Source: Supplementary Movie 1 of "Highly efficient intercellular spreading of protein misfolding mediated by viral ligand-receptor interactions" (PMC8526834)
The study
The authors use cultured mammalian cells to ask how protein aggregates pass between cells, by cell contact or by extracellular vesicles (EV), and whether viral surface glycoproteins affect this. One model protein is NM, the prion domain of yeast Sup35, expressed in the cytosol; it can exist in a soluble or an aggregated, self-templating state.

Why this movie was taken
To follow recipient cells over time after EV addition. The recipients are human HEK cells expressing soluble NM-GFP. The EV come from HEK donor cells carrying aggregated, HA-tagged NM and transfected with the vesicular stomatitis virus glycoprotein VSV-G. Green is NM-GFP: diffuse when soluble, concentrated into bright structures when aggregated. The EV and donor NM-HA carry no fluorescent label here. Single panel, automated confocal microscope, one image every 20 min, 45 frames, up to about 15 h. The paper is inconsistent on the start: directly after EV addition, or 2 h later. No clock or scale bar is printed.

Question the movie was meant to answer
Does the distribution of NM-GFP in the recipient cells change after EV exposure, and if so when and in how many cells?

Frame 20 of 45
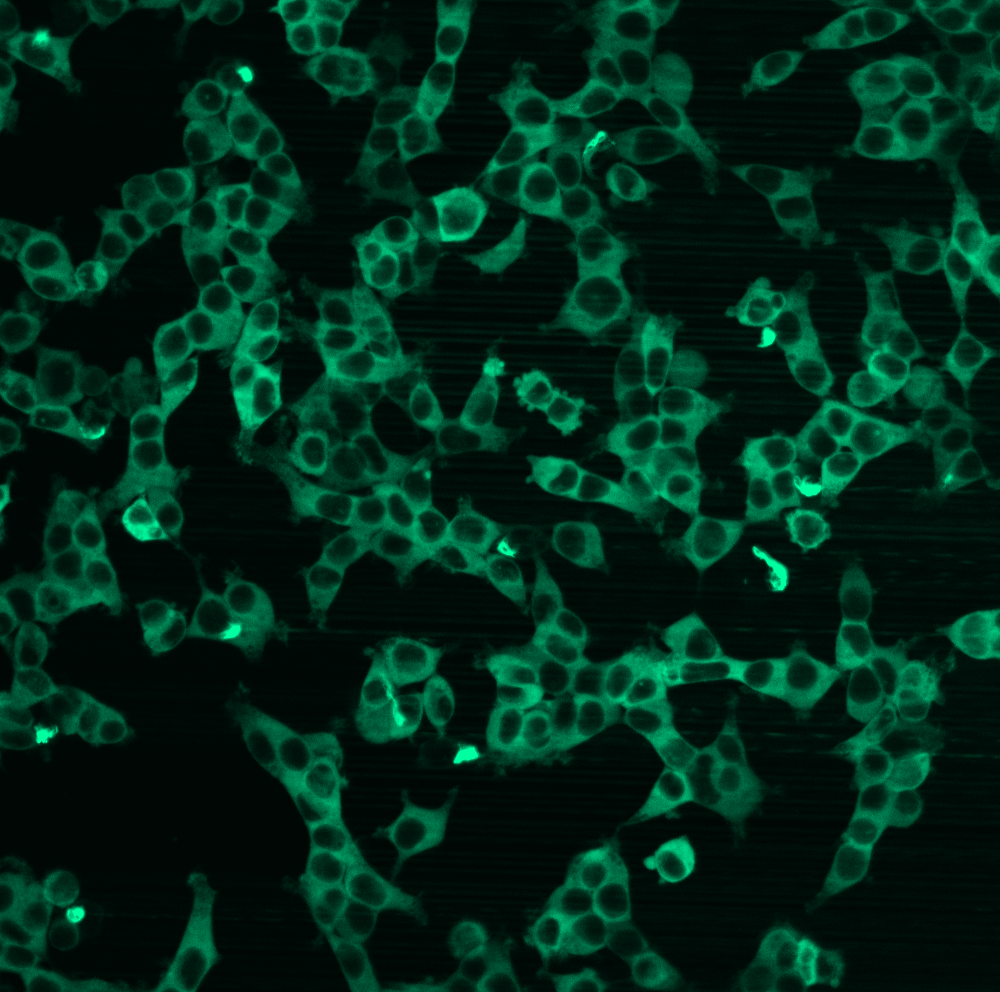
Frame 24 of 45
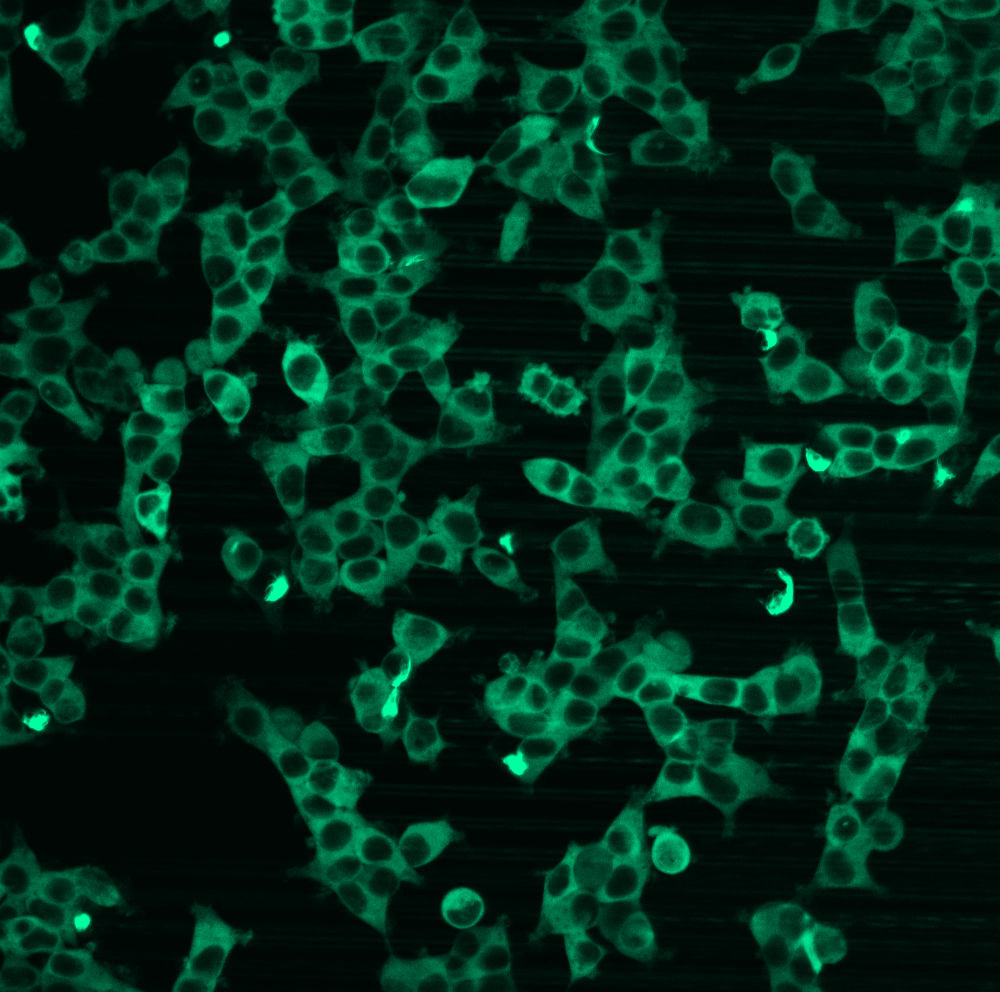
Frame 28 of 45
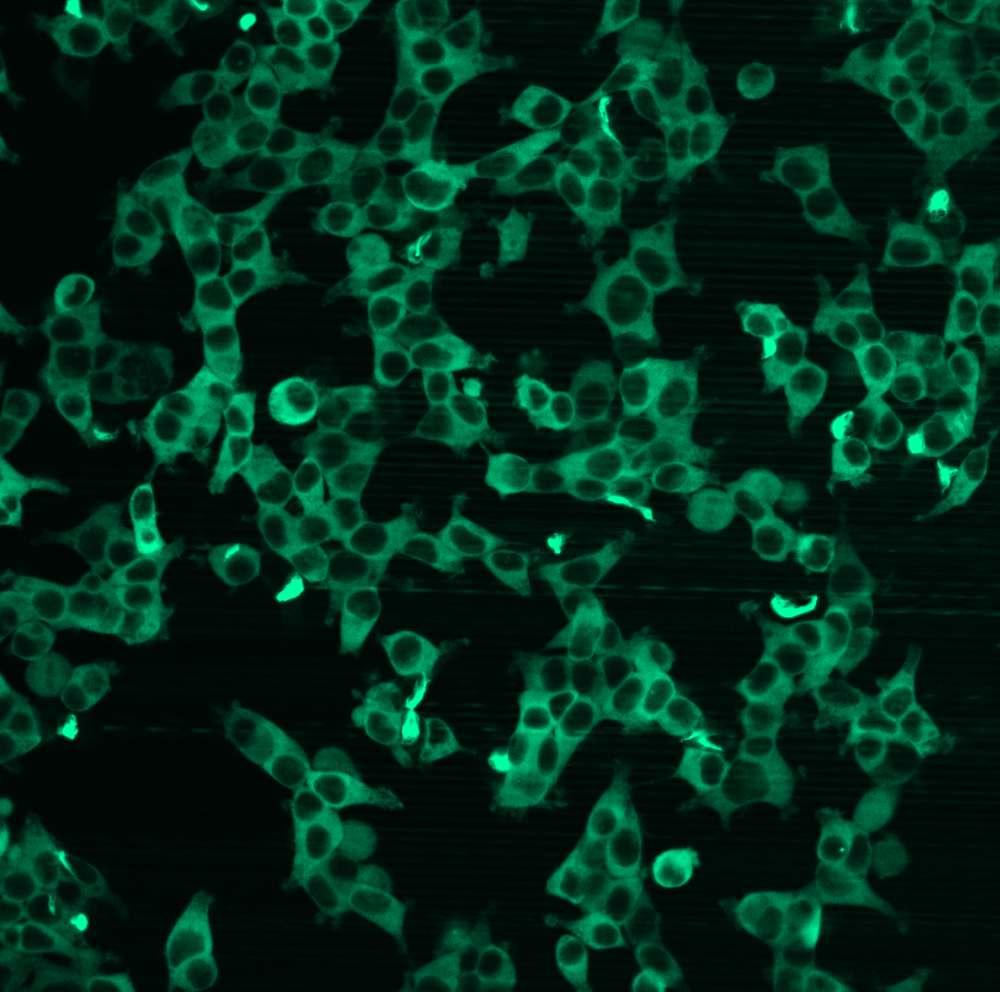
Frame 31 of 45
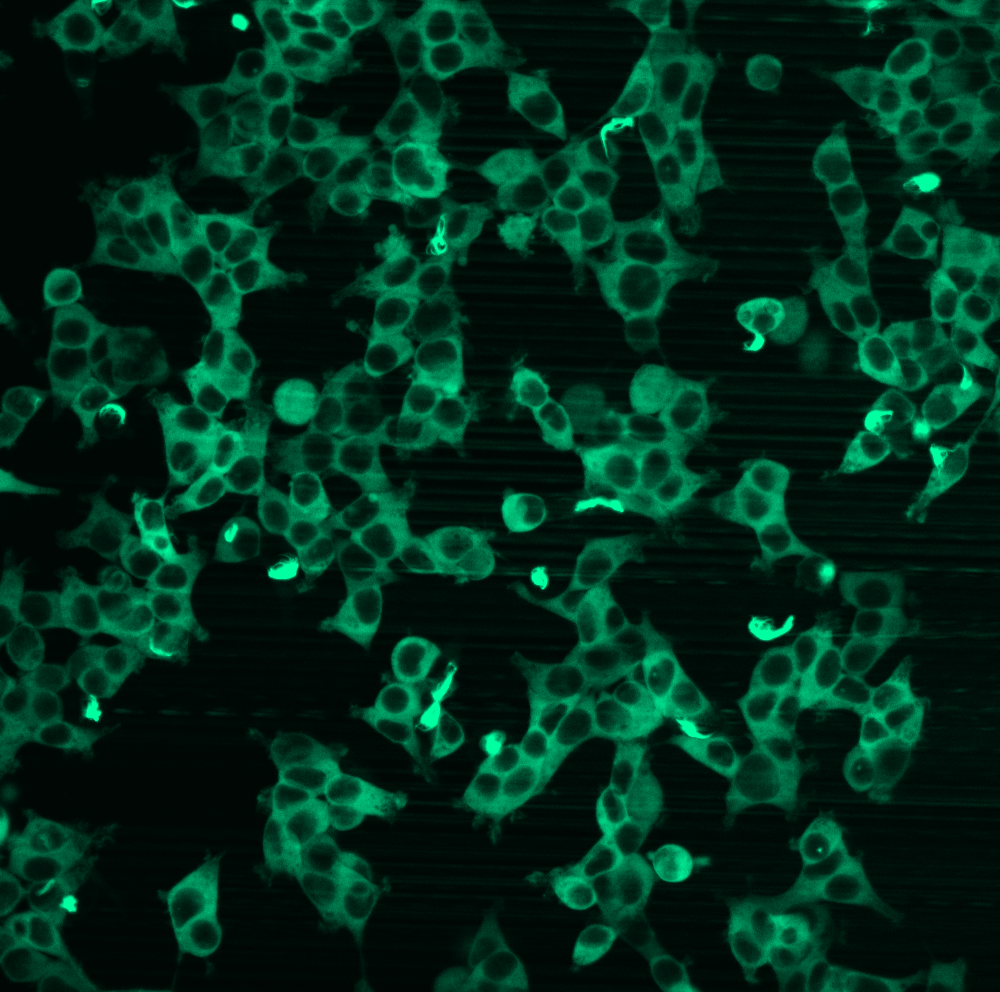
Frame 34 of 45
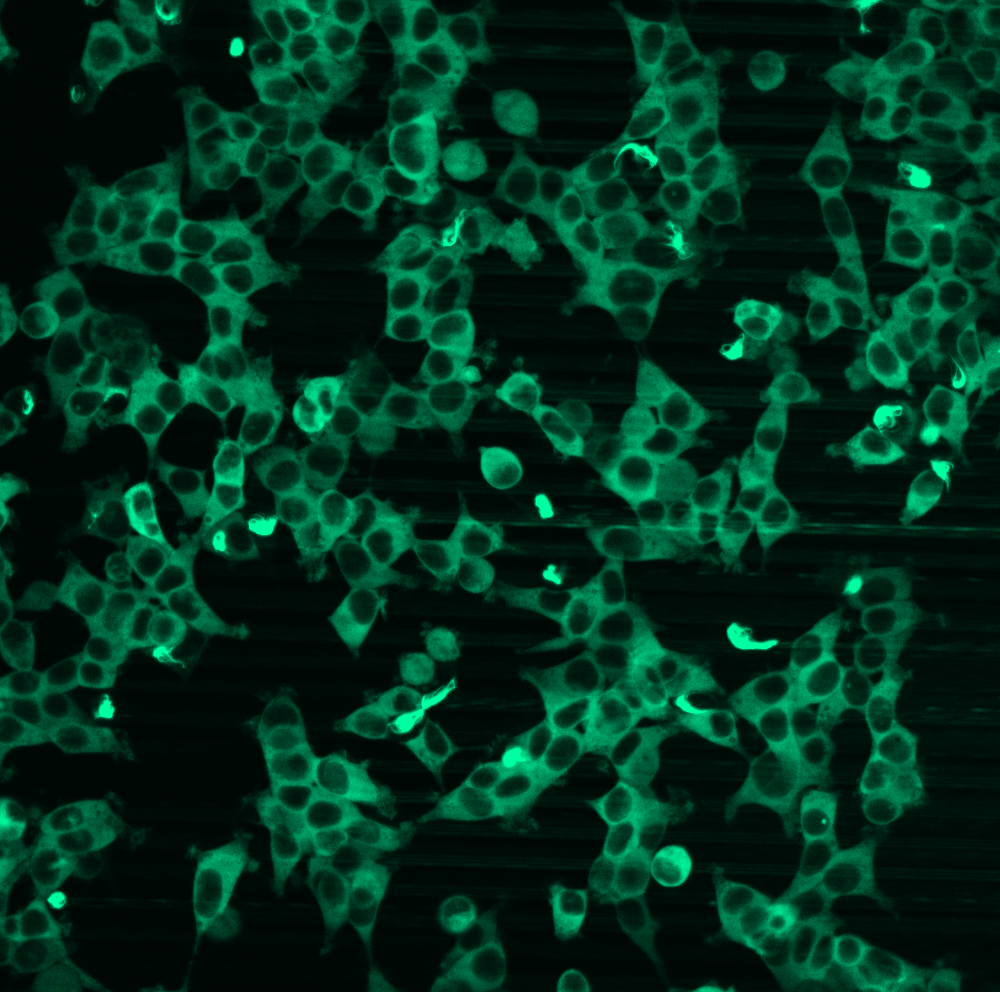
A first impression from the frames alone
One NM-GFP fibre spans two sister cells and stays pinched at their junction for about 9 h. Seen: after a division, a focus forms in one daughter on the side facing its sister, then one in the other daughter 20 min later. The two become one continuous structure with a narrow waist that persists to the last frame while both halves thicken. Later the halves differ: one opens into a frayed, hollow loop and the other stays a compact spindle. Diffuse daughters elsewhere flatten and move apart sooner. Inference: the fibre grew through the intercellular bridge, so one seed converted both cells, and the fibre may be blocking final abscission. A growing amyloid bundle crossing a midbody would be a transmission route that needs neither EV nor ordinary contact, and a possible mechanical cause of failed cytokinesis.

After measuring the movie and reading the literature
Prion fibre appears to join two sister cells
In one dividing cell, a bright prion-protein fibre formed across the contact between the two new daughters and stayed in one piece around a narrow waist for more than eight hours, but the movie cannot show whether it runs through the leftover division bridge or delays the final cut.

What cannot be tested comes first. Whether the fibre runs through the division bridge, whether one seed converted both sisters, and whether the final cut is delayed all need membrane and midbody labels, z-stacks or bleaching. This movie has one channel, there is no second movie, and the event is a single pair: 1 of 63 bright-object tracks viewed.

What is seen is clear. A cell in the small cluster at lower centre rounds up in frames 13-14 and is two daughters by frame 15, 280 min into the movie. In frame 16 an NM-GFP focus lies on the upper daughter's edge facing its sister; in frame 17 two lie in the lower daughter's facing rim, and the first is not visible. A line spans both cells in frame 18. Its dimmest point is near cytoplasm level in frames 18-19 and above it from frame 20.

From frame 20 it is one object to the end, 8 h 20 min. Both tips lengthen while the waist stays near the middle, widening from 1.4 to about 5 pixels. The lobes move together but flex by up to 50 degrees, and the lower one thins late on, so 'both halves keep thickening' is only partly right. Two pale bodies with separate nuclei flank the waist in frames 19-24.

A bundle that nucleated at the contact and grew through an open bridge fits best, at about 55%. The main rival is two fibres from seeds shared at division, pressed or anchored end to end; the flexible joint and the dim early waist suit it, and the resolution cannot exclude two membranes.

Blocked abscission cannot be judged. After about frame 32 the drained cell bodies are lost, so a persisting fibre does not prove persisting cell connection. One aggregate-free pair nearby still shows a thin thread 100-160 min after dividing, and another seems to stay side by side to the end, though it was not tracked.

The paper uses the movie only for onset time; Fig. 3a, the one figure of this experiment, shows another part of the field. The nearest opened paper, PMC4958257 from the same group, reports that induced aggregates reach both daughters, and PMC1750924 shows that polyglutamine inclusions can disturb the midbody. What remains new is one bundle that forms at the contact of fresh sisters and stays whole across it.

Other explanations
1. Two fibres, one per daughter, from seeds shared at division, abutting or anchored across sealed membranes (about 28%). For: passage of NM aggregates to both daughters is already reported; flexible joint; separate foci; dip in frames 18-19. Against: single line from frame 20, no separation in 25 intervals.
2. Fibre made in one sister and indenting the other, or both lobes in one cell beside its sister (about 10%). For: bodies unseen later; other single cells hold bent or frayed bundles (tracks 10, 37, 42). Against: two nuclei and two bodies straddle the waist in frames 19-24.
3. Sisters fused or never fully divided for another reason, such as VSV-G fusion (about 5%). Against: cleft on both sides of the waist.
4. Chance overlap in projection (about 2%): would not move as one for 8 h.
For blocked abscission, ordinary slow abscission is a full rival: 1 aggregate-free pair beside it, two cells by frame 34, is spread apart by frames 38-39 but still shows a thin thread in frames 39-42, 100-160 min later. Another aggregate-free pair that divides next to the fibre at about frames 20-24 seems to stay side by side to the end (identity judged by eye, not tracked), so staying close needs no fibre.

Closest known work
Nearest opened: PMC4958257 (passages; its movie not viewable). Same group, EV-seeded NM-GFP cells, live imaging; legend says induced aggregates are transmitted to both daughter cells during division. Left as new: one bundle forming after furrowing at the daughters' contact and staying whole across it for over 8 h.
PMC6048315 (passages and section): N2a NM-GFP time-lapse after recombinant fibrils; aggregates go to both daughters. Same difference.
PMC1750924 (passages): polyglutamine aggresomes go to one daughter with normal timing in HEK293 (70 vs 65 min); scattered inclusions delay mitosis (550 min) and one shows a thickened, disorganised midbody. No fibre across the bridge in the passages read.
PMC5823655 (passages): abscission can be delayed for hours and still be completed.
PMC4855533 (opening only; not opened): chromatin trapped in the bridge delays abscission.

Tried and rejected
Hinge angle from the principal axis gave about 180 degrees by construction and its lobe split failed in frame 35; replaced by a path through the segmented object. Diffuse GFP in the two sisters as a test for a sealed bridge: upper points read 18-28 and lower points 52-90 in frames 24-28, but hand-placed points mix nucleus and cytoplasm, so a real difference, which would speak for a sealed bridge, is neither shown nor excluded. Late waist brightness: saturated. Noise check by counting pixels above local median: cell edges dominate, uninformative. Tracks split and merge objects, so no rate is claimed.

